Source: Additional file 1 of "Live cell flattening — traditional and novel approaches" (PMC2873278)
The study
The authors compare ways of flattening living cells for microscopy (agar overlay, oil overlay and three PDMS microfluidic devices), using the social amoeba Dictyostelium discoideum as the test cell.

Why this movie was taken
It demonstrates TIRF imaging in the single layer device. A syringe pump withdraws buffer from a shallow channel (14 µm high at rest), and the pressure drop lowers the elastic PDMS ceiling onto cells lying on the cover slip. One cell of an AX2-derived strain expressing LimE-GFP, a marker for filamentous actin, is shown in greyscale (brighter = more label). TIRF shows only the part of the cell next to the glass. The caption says the movie was taken during flattening; it does not say when the pump was started or at what rate it ran. Images were taken at 2 per second, so 330 frames cover about 165 s; playback is 10 frames per second. The caption mentions binary thresholding, but the frames still show grey levels. Single panel, scale bar 10 µm, no printed clock.

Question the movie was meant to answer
What can be seen of filamentous actin at the glass-facing surface of a cell in this device, and how do it and the cell outline behave over time?

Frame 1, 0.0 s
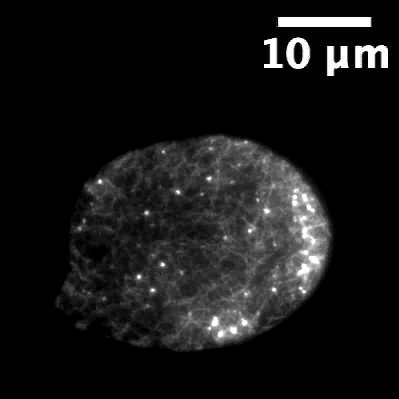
This Dictyostelium amoeba carries a thin actin cortex beneath its membrane, and LimE-GFP binds the filaments without marking monomers, so TIRF reports the F-actin lying within roughly 100-200 nm of the glass. In other work on these cells, Arp2/3-driven branched actin pushes out the front, myosin II contracts the rear, and short-lived actin foci mark either adhesion to the substrate or clathrin-mediated endocytosis. The lowered PDMS ceiling will test how this machinery behaves when the cell is squeezed and more of its ventral surface is pressed on the glass.

The cell already has a broad footprint, about 30 by 23 µm, far larger than a typical amoeba's contact area, so it is probably well flattened by now, though an unusually large cell could contribute. Its ventral cortex forms a fine mesh of filaments, with scattered foci under the cell body. The cell looks polarised: dense, partly merged foci line one smooth, convex margin, with a second cluster on an adjoining flank, while the opposite end is dimmer and ragged, with small projections. Which end leads is open. In migrating cells F-actin marks the front, but transient WASP-dependent spots at clathrin pits spread over the rear half [PMC6926487], so a foci-rich margin could be either.

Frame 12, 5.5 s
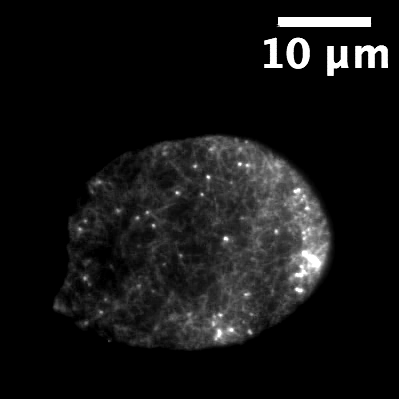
The cell is rebuilding its ventral actin within seconds while its outline barely moves. Foci under the cell body switch on and off in place: several fade within 2-5 s, one near the centre brightens steadily, and a new pair appears near the upper flank by about 2 s. Because gains and losses occur side by side, bleaching or focus drift cannot explain them all; local polymerisation and disassembly probably do, though a focus leaving the evanescent field would also fade.

Along the foci-rich margin, many separate foci dim while a few merge into one intense patch, and the flank cluster weakens. The mesh rearranges too, becoming denser behind that margin and sparser under the middle of the cell, perhaps as Arp2/3 activity shifts toward this side or the central cortex lifts slightly.

The convex margin has not measurably advanced, so its actin enrichment is not yet producing protrusion, and which end leads remains open. The ragged end changes only in small notches and its pointed tip.

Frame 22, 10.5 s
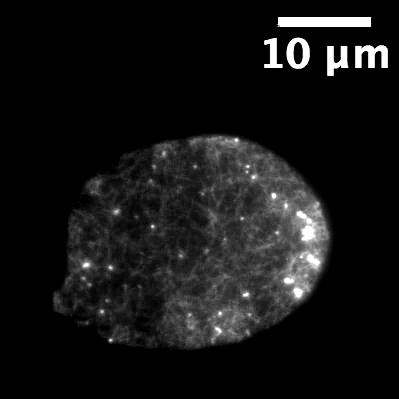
The cell is shifting actin assembly along its foci-rich margin without moving the foci themselves. The intense patch from 5.5 s shrinks, while a few faint dots about 2-3 µm along the margin brighten in place from about 6.5 s and form a comparable patch by 9 s. Foci on either side also strengthen, making a broken arc just inside the edge. Staying put while changing brightness fits local nucleation and disassembly, probably Arp2/3-driven, better than patches sliding along the cortex.

The central focus that was brightening earlier now fades almost completely. It was already there at the start, so it lasts at least 10 s. That lies between the 7 s mean life of WASP spots at clathrin pits [PMC6926487] and the 15-20 s of adhesive actin dots [PMC9197732]; without a clathrin or adhesion marker it remains ambiguous.

The mesh under the middle of the cell regains visible strands, so its earlier thinning was transient. The convex margin still has not advanced; the ragged end only reshapes locally, its pointed tip becoming blunt as a few nearby foci brighten.

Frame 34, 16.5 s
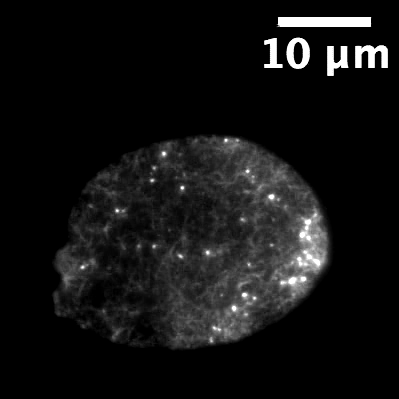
The cell is breaking its large marginal actin patch into separate foci, so the patch was probably a cluster of independent assembly sites, each with its own lifetime. The patch shrinks from about 12.5 s and resolves into small dots by 15.5-16.5 s. Toward the lower flank, one strong focus fades by about 14.5 s while its neighbour lengthens, then separates into two or three dots. Meanwhile, new foci ignite under the cell body: two become clear around 12.5-13.5 s and persist, one later trailing a faint actin wisp, so assembly continues away from the margin.

The ragged end suddenly gains contact with the glass. Its upper notches fill in, and between 14.5 and 15 s a smooth, rounded lobe more than 1 µm long appears beside a fading focus, then fills with fibrous F-actin. Blebs in confined Dictyostelium typically appear in under a second, whereas pseudopods grow slowly with actin throughout [PMC5051935], so a bleb is the likeliest reading, though existing membrane settling onto the glass would look similar. With the convex margin still not advancing, this end is now the more active one, although foci and mesh nearby fade.

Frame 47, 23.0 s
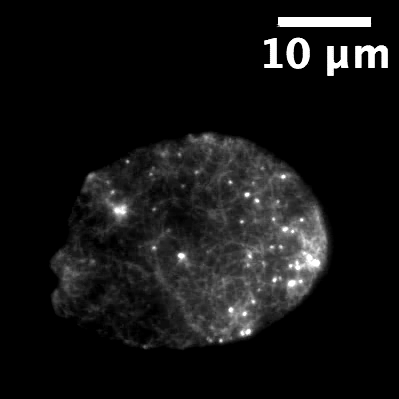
The cell now assembles actin at scattered sites, and its marginal enrichment changes form. The upper foci along the convex margin fade by about 20 s, leaving a diffuse F-actin band at the edge, while the lower pair swells around 18.5-20 s and then shrinks. New foci appear a few micrometres inside the margin, which still does not advance.

Under the cell body, the focus with the wisp fades as its neighbour brightens and persists, supporting independent lifetimes. Near the ragged end, a faint pair grows into an intense patch from about 20 s, linked by a faint strand to a new corner in the outline. It may be a larger adhesion or an endocytic cluster; pulling on that edge is only a guess.

From 20 s a long actin strand becomes visible, later lying between denser mesh on the convex side and a dimmer rear region. It could be newly bundled cortex or a filament bundle settling onto the glass. The ragged end's lobes creep out only about 0.2-0.3 µm.

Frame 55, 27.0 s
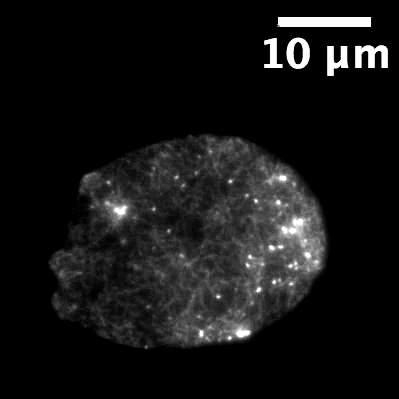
The cell is redistributing ventral F-actin again, and its convex margin now slips back by about 0.3 µm, its first clear retreat. The diffuse band at that margin thins and spreads inward, and the foci along its lower part shrink. About 2-3 µm inside, a group of faint foci brightens in place from about 24.5 s into four intense dots, so assembly moves between fixed sites. The persistent focus under the cell body nearly fades by 27 s, after roughly 13 s if it dates from the earlier pair.

The long strand blurs into the mesh by about 25 s as filaments fill the dim region behind it. It was therefore a transient boundary, probably cortex being rebuilt or settling onto the glass, rather than a stable bundle.

At the ragged end, the corner beside the intense patch rounds into a small lobe that gains only 0.3-0.4 µm, while the edge just below it loses F-actin and draws in or lifts off the glass by over 1 µm. The patch could still be restraining that stretch of edge, but nothing here reports force. The patch itself persists.

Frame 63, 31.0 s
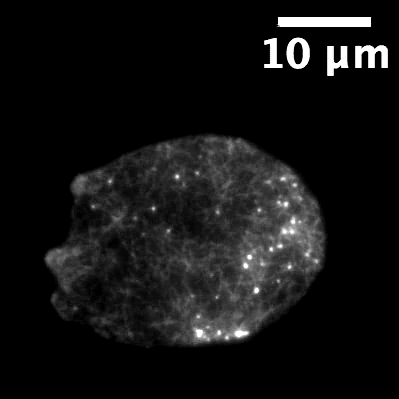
The cell is now extending its ragged end, where F-actin-filled lobes spread across the glass while the convex margin slips back by another 0.2 µm. The upper lobe gains roughly 1 µm, most clearly after 29.5 s, and the middle one about 0.5 µm, becoming a blunt point. Their diffuse actin fits small pseudopods, or blebs regaining a cortex. The cell's polarity is becoming clearer: this end advances while the foci-rich margin, now about 0.7 µm behind its starting line, gives way. That is a small shift rather than established migration.

The intense patch behind the upper lobe collapses by 28.5 s, leaving wisps that fade by 31 s. The lobe grows faster after that loss, so the patch was not needed to sustain extension; whether it was a restraining adhesion is a guess.

Near the convex margin, the four intense foci shrink from about 29.5 s, while a pair farther inward brightens in place. The lower-flank cluster also strengthens, so assembly remains locally timed rather than synchronised.

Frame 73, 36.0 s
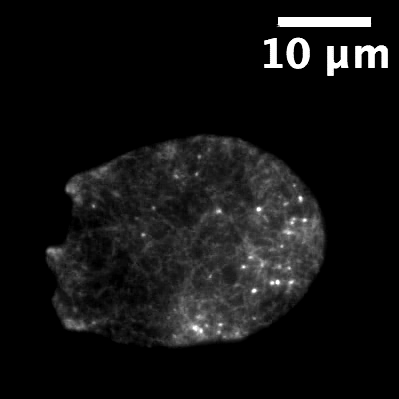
The cell is dispersing its strongest actin clusters while new sites ignite nearby. On the lower flank, the two intense patches shrink to small dots by 34.5-36 s as the surrounding mesh thickens, so F-actin there is shifting from foci to diffuse cortex. The inward pair near the convex margin fades, while a new pair appears closer to the edge around 33.5 s and becomes a row of three by 36 s. Farther up, one faint focus brightens steadily in place.

A round F-actin-poor area, roughly 2 µm wide, becomes clear among these foci from 33.5 s and persists. It may be a contractile vacuole or another organelle pushing the cortex aside, or a local gap in it; LimE cannot tell these apart.

At the ragged end, the upper lobe advances about 0.5 µm and the lower corner nearly 1 µm, but the middle lobe stalls. F-actin recedes from the middle lobe's base and remains at its tip, so extension is now uneven. The convex margin stays put.

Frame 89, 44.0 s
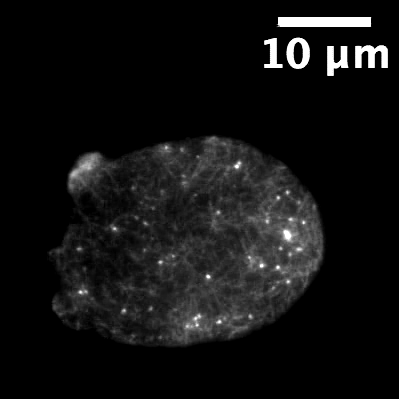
The cell now concentrates its protrusion in one place: the upper lobe at the ragged end. A second actin-rich bump emerges on its outer side by 38.5-40 s, and by 44 s the two have merged into a rounded dome that extends almost 2 µm beyond the earlier outline. The dome grows gradually over about 5 s and stays filled with label throughout. That suits a polymerisation-driven pseudopod better than a bleb, since blebs in confined Dictyostelium typically appear in under a second and almost empty of F-actin [PMC5051935], though unbound LimE-GFP in cytosol could supply part of the diffuse signal. The middle lobe meanwhile thins to a faint tip and the lower corner loses its bright F-actin, perhaps because the lobes compete for actin machinery.

The convex margin stays put, although a faint focus about 3-4 µm inside it brightens in place into an intense patch. Such patches again do not predict protrusion. Beneath the cell body, one focus peaks around 38.5-40 s and fades to wisps, while others ignite closer to the ragged end, so assembly now reaches that formerly sparse half. The round F-actin-poor area is no longer distinct by 44 s, fitting either an emptied vacuole or a refilled cortical gap.

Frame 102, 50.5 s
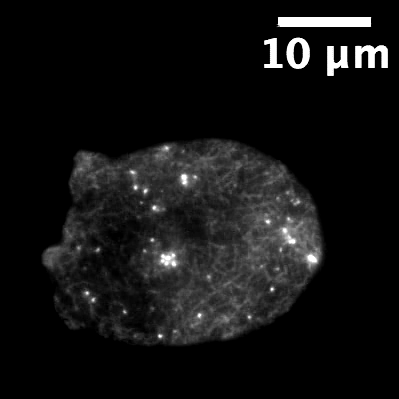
The cell is igniting neighbouring actin sites one after another under its body. One focus with faint companions brightens from about 44 s, others join beside it within 4 s, and by 48.5 s they form a rosette of about seven, roughly 2 µm wide, with a halo of diffuse F-actin that grows clearer. Serial ignition in fixed positions could mean that an active site recruits its neighbours or that all answer one local trigger; coincidence is not excluded. Clustered endocytic sites or a podosome-like adhesion are both possible. A second, smaller cluster starts to brighten near the upper flank from about 47 s.

The upper dome stalls as its F-actin fades, leaving a duller, angular lobe, while the middle lobe fills with F-actin, rounds up and extends about 0.7 µm. Protrusion therefore did not stay concentrated in the dome. This alternation fits competition between lobes, but does not prove it. F-actin also refills the dark gap between them.

Near the convex margin, the intense patch breaks into a short chain of foci, and another patch ignites at the edge from 46 s. That edge still does not advance. The lower-flank cluster fades into coarse mesh.

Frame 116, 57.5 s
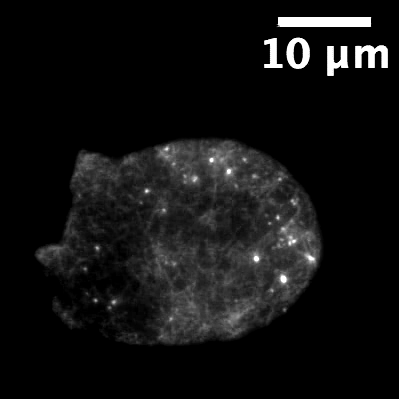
The cell is dismantling the rosette under its body within a few seconds. Its foci thin into separate dots by 53 s, sit in a fading halo by 54-55 s and are almost gone by 57.5 s, after about 13 s. That argues against a long-lived adhesion, though clustered endocytosis remains unproven. The smaller cluster near the upper flank runs several seconds later: it peaks around 54 s as the rosette collapses and is still fading at 57.5 s. Each cluster therefore keeps its own clock, so no cell-wide signal is needed.

On the convex side, a focus ignites at 54 s with faint radiating wisps and becomes compact by 55 s; a second follows from 56.5 s. Wisps at onset suggest nucleation drawing in or branching from local cortex. The marginal patch narrows into an inward-pointing streak, without advance there.

At the ragged end, the middle lobe extends another 0.7 µm or so and tapers, while the upper lobe stays angular. The lower corner fills with F-actin around 53-55 s, then fades, so two lobes were active together, weakening strict competition between them. Mesh thins behind these lobes, perhaps through disassembly or cortex lifting.

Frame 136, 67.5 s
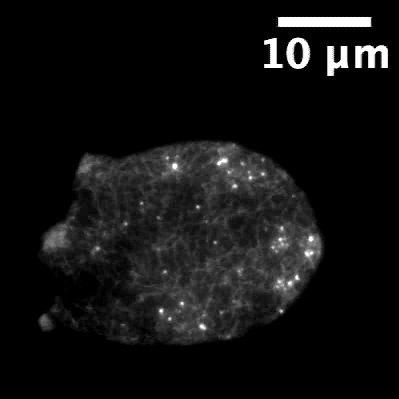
The cell is changing how it protrudes at its ragged end. The lower corner dims by 61-62.5 s, then between 62.5 and 64 s bears a smooth, round knob on a narrow neck, which stays evenly filled. The middle lobe empties to a faint rim, its tip slips back about 0.5 µm, and between 66 and 67.5 s a uniform dome roughly 2.5 µm wide fills beside it. Such sudden, rounded, featureless structures suggest blebs. In confined Dictyostelium, however, a bleb rebuilds its cortex in about a second [PMC5051935], so an even fill lasting several seconds makes the knob the weaker case. Cytosolic label or membrane settling onto the glass could also contribute. The upper lobe withdraws slightly.

On the convex side, the focus lit at 54 s fades by about 62.5 s, while its larger neighbour breaks into separate foci by 66 s. Another group brightens into a row by 62.5-64 s, then spreads into a rosette, so clustered assembly recurs. New foci also ignite at the edge and on the lower flank, without clear advance. Strands refill the sparse regions under the cell as the ventral mesh coarsens, probably through local cortex rebuilding or renewed contact.

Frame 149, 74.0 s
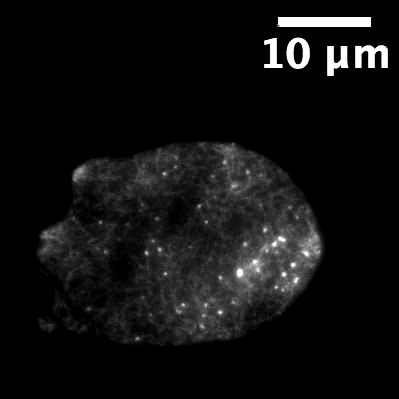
The cell is lighting up a line of actin sites on its convex side. About 8-9 µm inside the margin, faint foci brighten from 68.5 s and condense into one intense patch by 72-73 s. A diffuse F-actin streak then appears between it and the foci nearer the edge, with a new focus along it, forming a roughly 6 µm line by 74 s. Local assembly spreading from active sites, or cortex bundling between them, could explain this; LimE cannot separate them. The strong upper-flank foci meanwhile fade, and the edge foci partly give way to a diffuse band, still without advance.

At the ragged end, the round knob loses its uniform fill from 69.5 s and becomes a faint rim by 71-72 s, while the middle dome becomes streaked. This fits a bleb reading, since blebs normally rebuild a cortex, although lifting from the glass could also dim the knob's interior. The upper lobe rounds, extends sideways about 0.5 µm and gains F-actin at its tip, so protrusive activity resumes there.

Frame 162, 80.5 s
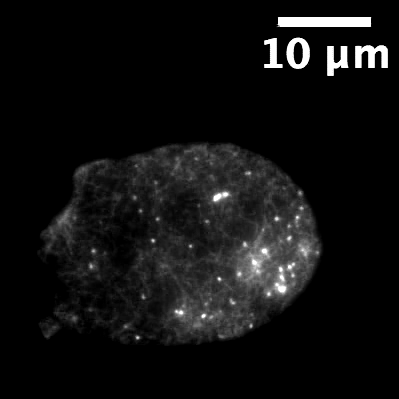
The cell is converting its line of actin sites into a compact, aster-like patch. The inner focus weakens as its neighbour peaks around 77-78.5 s, the outer foci fade, and by 79.5 s a diffuse F-actin halo with fine radiating strands surrounds the remaining dots. The line was therefore short-lived; spreading local assembly fits better than a lasting bundle, though the strands could be older cortex gathered there.

A focus also ignites at 76 s in a sparse region under the upper cell body and becomes an intense pair by 79.5 s, so assembly does not need a dense surrounding mesh. Foci near the lower convex edge intensify and partly merge, still without advance.

At the ragged end, the upper lobe's tip loses F-actin without clearly retracting, while a fibrous F-actin band strengthens along the middle lobe's upper side. The notch there partly fills, perhaps through local polymerisation or renewed glass contact. The detached-looking knob becomes angular and mesh-filled, consistent with a bleb rebuilding cortex.

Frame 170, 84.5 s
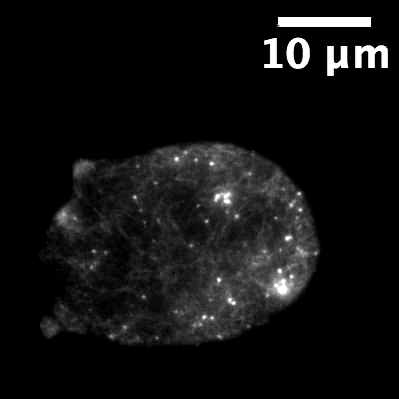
The cell is dismantling the aster-like patch while a neighbouring site grows into a new cluster. The aster's foci shrink from 82 s and its halo thins into coarse mesh by 84 s, so it was a brief burst of assembly. Under the upper cell body, the intense pair gains a third part by 82 s and becomes four or five closely packed foci by 84.5 s, with short wisps around them. As in the earlier rosette, foci join one after another, so an active site may promote assembly beside it, though chance neighbours are not excluded. At the lower convex edge, several foci fade while the largest persists in a brighter halo, again without advance. A row of three ignites near the upper flank from about 82.5 s.

At the ragged end, the fibrous band condenses by 82-82.5 s into a compact F-actin patch, and the edge beside it bulges outward about 0.5 µm. The upper lobe refills with F-actin and rounds into a small knob by 84 s. Renewed protrusion at both sites is likely, though the middle lobe's old tip fades, and bleb and pseudopod remain indistinguishable.

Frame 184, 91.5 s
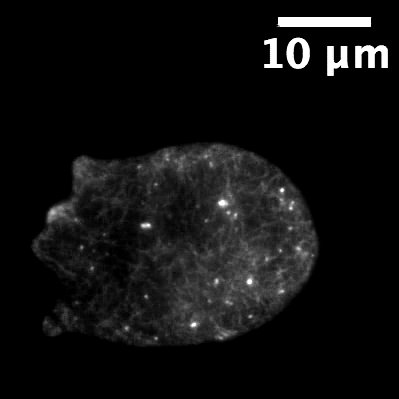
The cell is breaking up its two strongest actin clusters, with unequal timing among neighbouring sites. Under the upper cell body, the close-packed foci gain a halo of fine strands by 85.5-87 s, shrink to a pair by 88 s and leave one compact patch by 91.5 s. A halo appearing as foci drop out recalls the aster; filaments may be spreading into nearby cortex. The survivor shows that clustered sites need not switch off together, unlike the first rosette. The large focus at the lower convex edge fades from about 87 s, and its halo becomes ordinary mesh, still without advance.

New sites ignite elsewhere: a faint focus in the sparse mid-body grows into an intense, elongated patch by 90.5 s, and another brightens on the convex side from 89 s.

At the ragged end, the middle lobe's faint tip refills by 87-88 s and extends nearly 1 µm, so its earlier fading was not lasting withdrawal. The bulge above it dims, then gains an intense F-actin cap by 90.5 s as it extends similarly. Polymerisation probably contributes there. The upper lobe dims and becomes angular.

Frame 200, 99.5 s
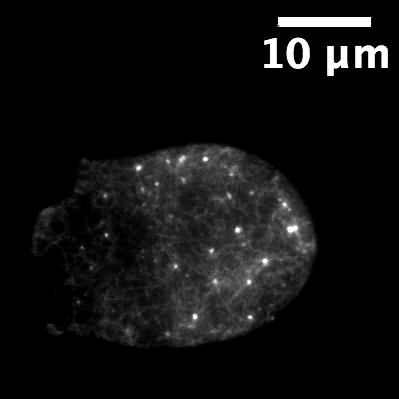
The cell abruptly changes its ragged end while actin assembly continues on the convex side. The intense cap thins by about 95.5 s, then between 95.5 and 97 s the notch between bulge and middle lobe fills with one blunt lobe. This speed suggests a bleb, weakening my polymerisation reading there. By 99.5 s that lobe is a hooked, rim-like structure, and F-actin has vanished beneath its lower side, leaving a deep indentation. The upper lobe and detached-looking knob also fade. Retraction or lifting from the glass could explain these losses.

On the lower convex side, two foci gain a diffuse halo from 94 s, then straight strands several micrometres long become clear as both foci shrink by 99.5 s. Filaments may spread from these sites, or tension may align existing cortex; LimE cannot distinguish these.

The mid-body patch and close-packed remnant fade by 97-98 s as an upper-flank row and an intense convex-edge pair ignite, still without advance.

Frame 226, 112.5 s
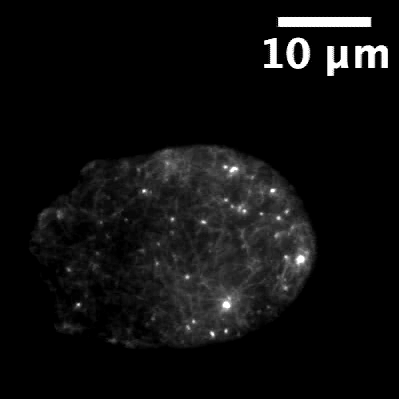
The cell is restoring actin-rich contact at its ragged end. The hooked lobe fills with F-actin by about 104 s and extends roughly 0.5 µm by 106 s; mesh then reappears across the deep indentation, most clearly by 110.5-112.5 s, and the notch above narrows. The earlier loss was therefore not lasting retraction. Membrane settling back onto the glass or cortex regrowth could restore the signal.

On the lower convex side, the two foci dissolve into a dense, diffuse mesh by 104-106 s, which later thins. A new focus lights nearby by 106 s, swells by 110.5 s and gains radiating strands several micrometres long by 112.5 s. This aster surrounds a focus at peak brightness, so my link between halos and foci dropping out was too narrow.

Near the upper convex side, foci form an open ring around an F-actin-poor area by 104-106 s, perhaps around an organelle, then regroup as a tighter cluster. The convex-edge pair fades, and another intense site ignites farther along by 110.5 s, still without advance.

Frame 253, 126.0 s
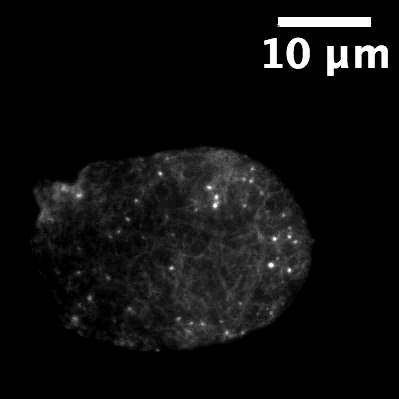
The cell now builds a new actin-rich protrusion at its ragged end while the convex margin yields slightly. A small outgrowth appears on the upper side of the hooked lobe by 117 s and becomes an angular lobe by 119 s. F-actin then accumulates in it, strongest by 124-126 s at the notch beside the upper lobe, and the local edge ends 2-3 µm farther out. Gradual, actin-filled growth over about 9 s suits a pseudopod better than a bleb, though cytosolic label limits certainty.

The convex margin slips back by roughly 0.5 µm, leaving a tiny point from about 121.5 s that follows the edge inward with a slight lag, possibly a short retraction fibre. Since the start this margin has lost about 2.2 µm and the ragged end has gained about 2.6 µm, so the cell has shifted slowly toward the ragged end, which is acting as its front.

The aster collapses to mesh by 117 s. The intense edge patch peaks with a diffuse halo at 115-117 s, splits by 119 s and vanishes by 124 s, as other foci ignite farther in. Mesh also refills under the convex half, so cortex turnover continues there without protrusion.

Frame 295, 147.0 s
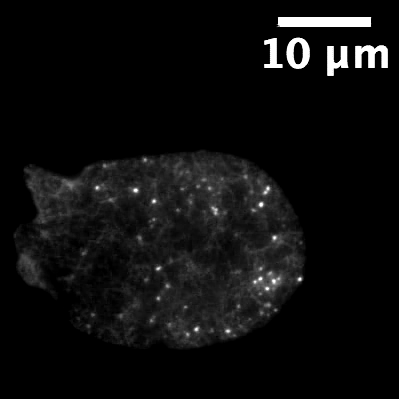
The cell now makes its fastest coordinated shift so far toward the ragged end, best explained by actin-driven protrusion there and slower retraction opposite. The middle lobe fills with F-actin and advances almost 2 µm, mostly by 136.5 s; the upper lobe's tip moves out about 2 µm and carries a fibrous fan of F-actin. The convex margin slips back roughly 0.8 µm, extending its earlier retreat. The ends move unequally, so drift alone cannot explain this. Myosin II probably helps retraction, but is not visible. Below the middle lobe, the lower flank loses signal and pulls inward or lifts off the glass.

Near the lower convex edge, foci multiply and merge into an intense patch by 136.5 s, resolve into separate dots by 140 s and form a looser rosette by 147 s. Renewed ignition probably sustains this region for about 20 s, longer than the first rosette. The mesh under the middle and convex half thins by about a fifth to a third meanwhile, while the whole footprint dims by only about a tenth, so disassembly or cortex lifting probably adds to bleaching.

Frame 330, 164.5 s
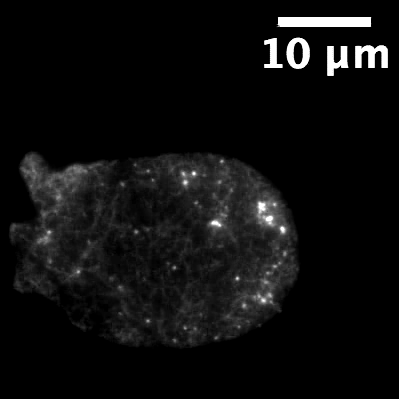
The cell keeps shifting slowly toward its ragged end. The convex margin slips back another 0.6 µm or so, while opposite it the upper lobe rounds into a knob and extends over 1 µm. F-actin caps that lobe's base at 156-158.5 s and fills the notch there, then thins. The lower corner of the middle lobe also fills brightly at 153-158 s, gains about 0.5 µm and fades into mesh. Ventral mesh refills behind the lobes by 164.5 s, through cortex growth or renewed glass contact. The retreat has now added up to about 3.6 µm, so this is slow, sustained displacement, with the foci-rich margin as the rear.

On the retracting side, bursts of assembly succeed one another: a lower-flank cluster with a diffuse halo peaks at 153-156 s and is gone by 161.5 s, as an upper patch grows, then splits by 164.5 s. A travelling excitatory signal is possible, but the foci ignite in place, so separate bursts would look the same. Small foci finally line the receding margin, perhaps adhesions or endocytic sites recovering surplus membrane.

The footprint, now about 31 by 21 µm, is slightly elongated rather than steadily spreading, and flattening has not stopped actin turnover.

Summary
This Dictyostelium cell continuously rebuilds the F-actin cortex pressed against the glass, combining a fine filament mesh with brief local bursts of assembly. Foci appear and fade almost in place: tracked foci last a median of about 8.5 s, the brightest about 13 s, and 90% under 18 s. Some gather in clusters, such as the rosette under the cell body (44-57.5 s) and the aster-like patches (about 80 and 112 s). Dense foci line the convex margin at 0 s, but that margin proves to be the rear. The ragged end instead extends lobes from 15 s, with larger advances at 36-44 s, 50-57.5 s and after 117 s.

The ragged end advanced about 5 µm while the convex margin retreated about 3.6 µm, starting around 23 s and fastest after 126 s. The cell therefore shifted toward its ragged end at roughly 1.5 µm/min. Foci near the retreating margin creep with it at about 1-1.5 µm/min while those under the middle move much less, so stage drift cannot be the sole cause. Arp2/3 assembly and myosin II contraction probably drive this, but neither is labelled.

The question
The movie answers the question partly. It clearly shows a fine ventral mesh, discrete foci, clusters and short-lived asters, and their turnover over seconds (0-10.5, 44-57.5 and 104-117 s). The outline changes more slowly overall: lobes extend and reshape at one end, sometimes within a second, while the smooth opposite margin recedes (0, 57.5, 91.5 and 164.5 s). The footprint goes from about 30 by 23 to 31 by 21 µm at nearly constant area, so it elongates without spreading.

The movie cannot show what flattening itself does. The cell is already broad at 0 s, pump timing is unknown, and there is no unflattened control. TIRF cannot separate retraction from lifting off the glass, and mean signal falls by about 45%, so slow mesh thinning partly reflects bleaching or lost contact.

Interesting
1. Bright foci favour the retreating side throughout: the convex quarter of the cell's length holds about 38% of them in 21% of the footprint, the ragged quarter about 7% in 17%. Clathrin-associated WASP spots show a similar rear bias and last about 7 s [PMC6926487]; adhesive actin dots last 15-20 s [PMC9197732]. The measured lives overlap both. I am confident of the bias but not of its cause. Dual-colour TIRF with clathrin or paxillin, plus Arp2/3 inhibition, would help.

2. Neighbouring foci sometimes ignite in sequence, as in the rosette of about seven at 48.5 s, which fades by 57.5 s. Across the movie, however, neighbours within 2 µm ignite within 2 s of each other no more often than when times are shuffled within half-minute blocks. Local coordination is therefore only a possibility, though the count may miss foci that merge. Ras or PIP3 reporters at higher resolution would test it.

3. Some rounded outgrowths at the advancing end look like blebs: lobes or domes appear within about 1 s at 15 and 66-67.5 s, then become mesh-filled or streaked. Load shifts Dictyostelium from pseudopods to blebs in other work [PMC7007555]. Confidence is low to moderate, because cytosolic label and renewed contact could mislead, and the knob at 64 s stays filled longer than a typical bleb. A membrane marker, faster imaging and myosin II-null cells under graded compression would test it.

